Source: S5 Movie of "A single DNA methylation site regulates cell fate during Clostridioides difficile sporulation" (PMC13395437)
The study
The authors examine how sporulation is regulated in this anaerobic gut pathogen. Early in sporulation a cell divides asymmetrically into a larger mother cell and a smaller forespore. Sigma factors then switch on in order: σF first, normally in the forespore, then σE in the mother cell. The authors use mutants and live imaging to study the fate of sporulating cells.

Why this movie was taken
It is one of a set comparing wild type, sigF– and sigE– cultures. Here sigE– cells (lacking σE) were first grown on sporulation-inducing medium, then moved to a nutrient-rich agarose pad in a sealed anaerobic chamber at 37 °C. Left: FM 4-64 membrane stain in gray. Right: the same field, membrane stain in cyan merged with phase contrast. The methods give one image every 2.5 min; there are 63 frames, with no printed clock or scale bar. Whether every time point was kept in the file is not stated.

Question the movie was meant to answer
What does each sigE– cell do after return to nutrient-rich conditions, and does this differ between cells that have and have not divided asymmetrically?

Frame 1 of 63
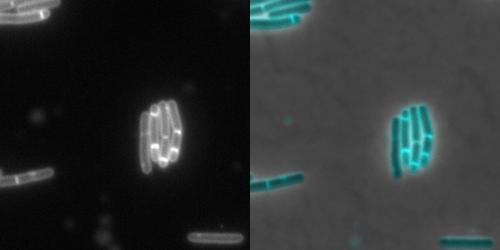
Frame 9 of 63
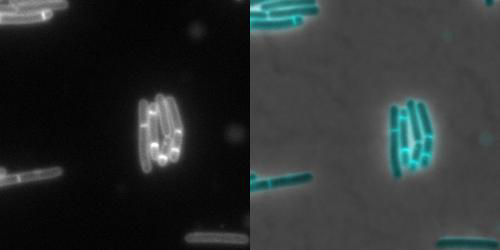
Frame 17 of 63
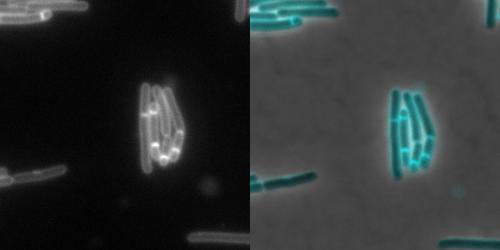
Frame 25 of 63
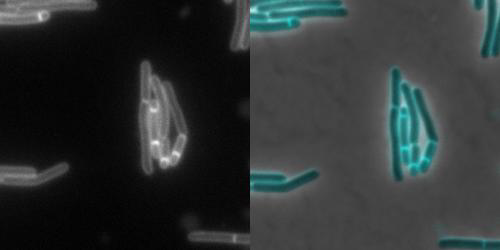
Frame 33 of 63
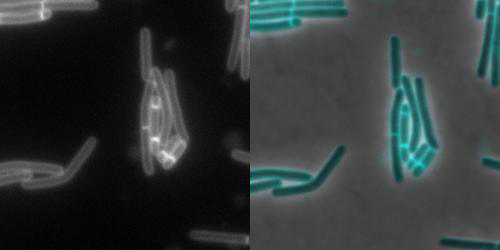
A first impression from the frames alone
Sisters in the same spot take opposite fates, and only the one without a polar septum re-enters vegetative growth. Seen: in both pairs the sister without a polar septum elongates, passes twice its starting length and divides by about frame 41. Its attached partner keeps its length and septum and never elongates. The sisters share medium and recent ancestry, so local nutrients do not explain the split. Inference: a state acquired at or just after asymmetric division blocks growth even without σE. Early forespore σF activity, or loss of most of one chromosome to the forespore, are candidates. Both partners have the septum at the pole away from the shared boundary, which hints at old-pole bias, but only in two pairs.

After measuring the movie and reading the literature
Walled-off sisters stall while their partners regrow
In two of two apparent sister pairs of sporulating C. difficile lacking sigma-E, the sister that had already built a polar wall stayed arrested on fresh medium while its partner tripled in length and divided, but in the replicate movie two of five measured cells with polar walls grew anyway, so the wall alone does not fix the outcome.

The first reader's observation is real. In 2 of 2 end-to-end pairs in the central clump, the non-septate cell triples in length by frame 41 and makes a mid-cell septum, while the septate partner stays near 30 px. Kinship is inferred, because the parental division precedes the movie. One arrested cell brightens and deforms after frame 43, so its arrest is clean only until then.

The cause is untested: these movies have no sigma-F reporter or DNA stain. The authors conclude that sigma-F capability commits septate cells, and they illustrate it with this very field. That fits the S5 sisters best, at about 65%.

Three measurements limit it. First, in the sigE- replicate S6, 2 of 5 measured septate cells grew. A cell with septa at both ends went from about 73 to 122 px by frame 28, with septum spacing rising from 58 to 102 px, and formed a new septum at frames 41-44. Another went from 68 to 100 px by frame 21 with its septum in place. Faint boundaries leave some doubt about outlines. The other three stayed static.

Second, the sigF- control is not a uniform regrowth of septate cells. In one disporic cell the small polar compartments grew from 13 to 42 and 11 to 21 px, while the middle stayed at 32-34 px and was lost by frame 52; the middle of another stayed at 39-40 px. Bodies can therefore stall without sigma-F, which revives chromosome loss for disporic cells. It is less likely for the S5 sisters, which show one septum each; a single-septum sigF- body did lengthen, about 52 to 83 px. Third, the isolated WT septate cell lengthened slightly at fixed threshold, 58 to 71 px, part of it probably threshold spread.

The literature makes both patterns less surprising. PMC5104909 says that B. subtilis forespores lacking sigma-F regrow around an empty middle compartment, and that cells can abort before sigma-E is active, citing earlier work I did not open. The S6 exceptions would be a C. difficile example of that.

The old-pole hint rests on two pairs and is not supported. Septum brightness does not predict fate.

So the core is in the source paper. What remains is a neat sister control (two pairs) and two apparent exceptions. The decisive test is to count septate sigE- cells by fate, with a sigma-F reporter and DNA stain, from before septation.

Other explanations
(1) Chromosome loss from the body. For: in sigF- disporic cells the small polar compartments regrow while the middle stalls (32 to 34 px; 39 to 40 px), as expected if both chromosomes were exported; PMC5104909 states that sigma-F-less cells have an empty middle compartment and that their forespores resume growth, citing Dworkin and Losick 2005. Against, for the S5 sisters: each shows one septum, so should keep a chromosome; a single-septum sigF- body grew about 52 to 83 px. Against, for disporic cells in general: the S6 arc has septa at both ends and its body grew. About 20% for the S5 sisters, about 60% for disporic cells. My first report set this at 7%, which was too low. (2) Dying cells. For: late bright staining in the right-hand S5 sister and the upper-left cell. Against: the second septate sister kept its form to f55. About 10%. (3) Old-pole bias. Two pairs only, many cells septate at both poles; PMC4714977 calls the pole randomly chosen (abstract). Below 5%. (4) Nutrients or crowding: touching cells differ. Below 3%. (5) S6 growers misread. For: a weak boundary about 20 px behind the arc's left septum at f26-28, and a spot in the second cell that could be a boundary. Against: no boundary in the arc at f1; phase shows the second cell as one rod; even from spot to septum it grows 40 to 61 px. About 25% that at least one is misread.

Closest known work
Source PMC13395437 (opened): same movie, same rule; no sister comparison or exceptions found. PMC5104909 (opened at passages): B. subtilis; forespores of sigma-F-less disporic cells regrow around an empty middle (citing Dworkin and Losick 2005), and until sigma-E is activated sporulating cells may abort and resume growth (citing Narula et al. 2012); those two originals were not opened. This is the nearest known result for both the sigF- compartment pattern and the sigE- exceptions; it differs in organism and medium. PMC3789829 (opened at passages): C. difficile sigF and sigE mutants form disporic cells, with strong DNA stain in forespores and diffuse signal in the mother cell; no return to rich medium. PMC3269414 (opened at passages): no sister-fate passage found. PMC4714977 (abstract only). Left as new: the S5 sister pairs as an internal control and two apparently septate C. difficile sigE- cells that regrow.

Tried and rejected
Septum brightness as fate predictor: ranges overlap (arrested 1.4-2.5, growing 1.75-2.26, vegetative 1.8-2.2). My own first argument that sigF- growth excludes chromosome loss: rejected once compartments were measured. Automatic phase trace of the static central S6 cell slipped to another row, replaced by septum spacing. Old-pole bias: two pairs only. S6 sister pairs: too crowded to score.

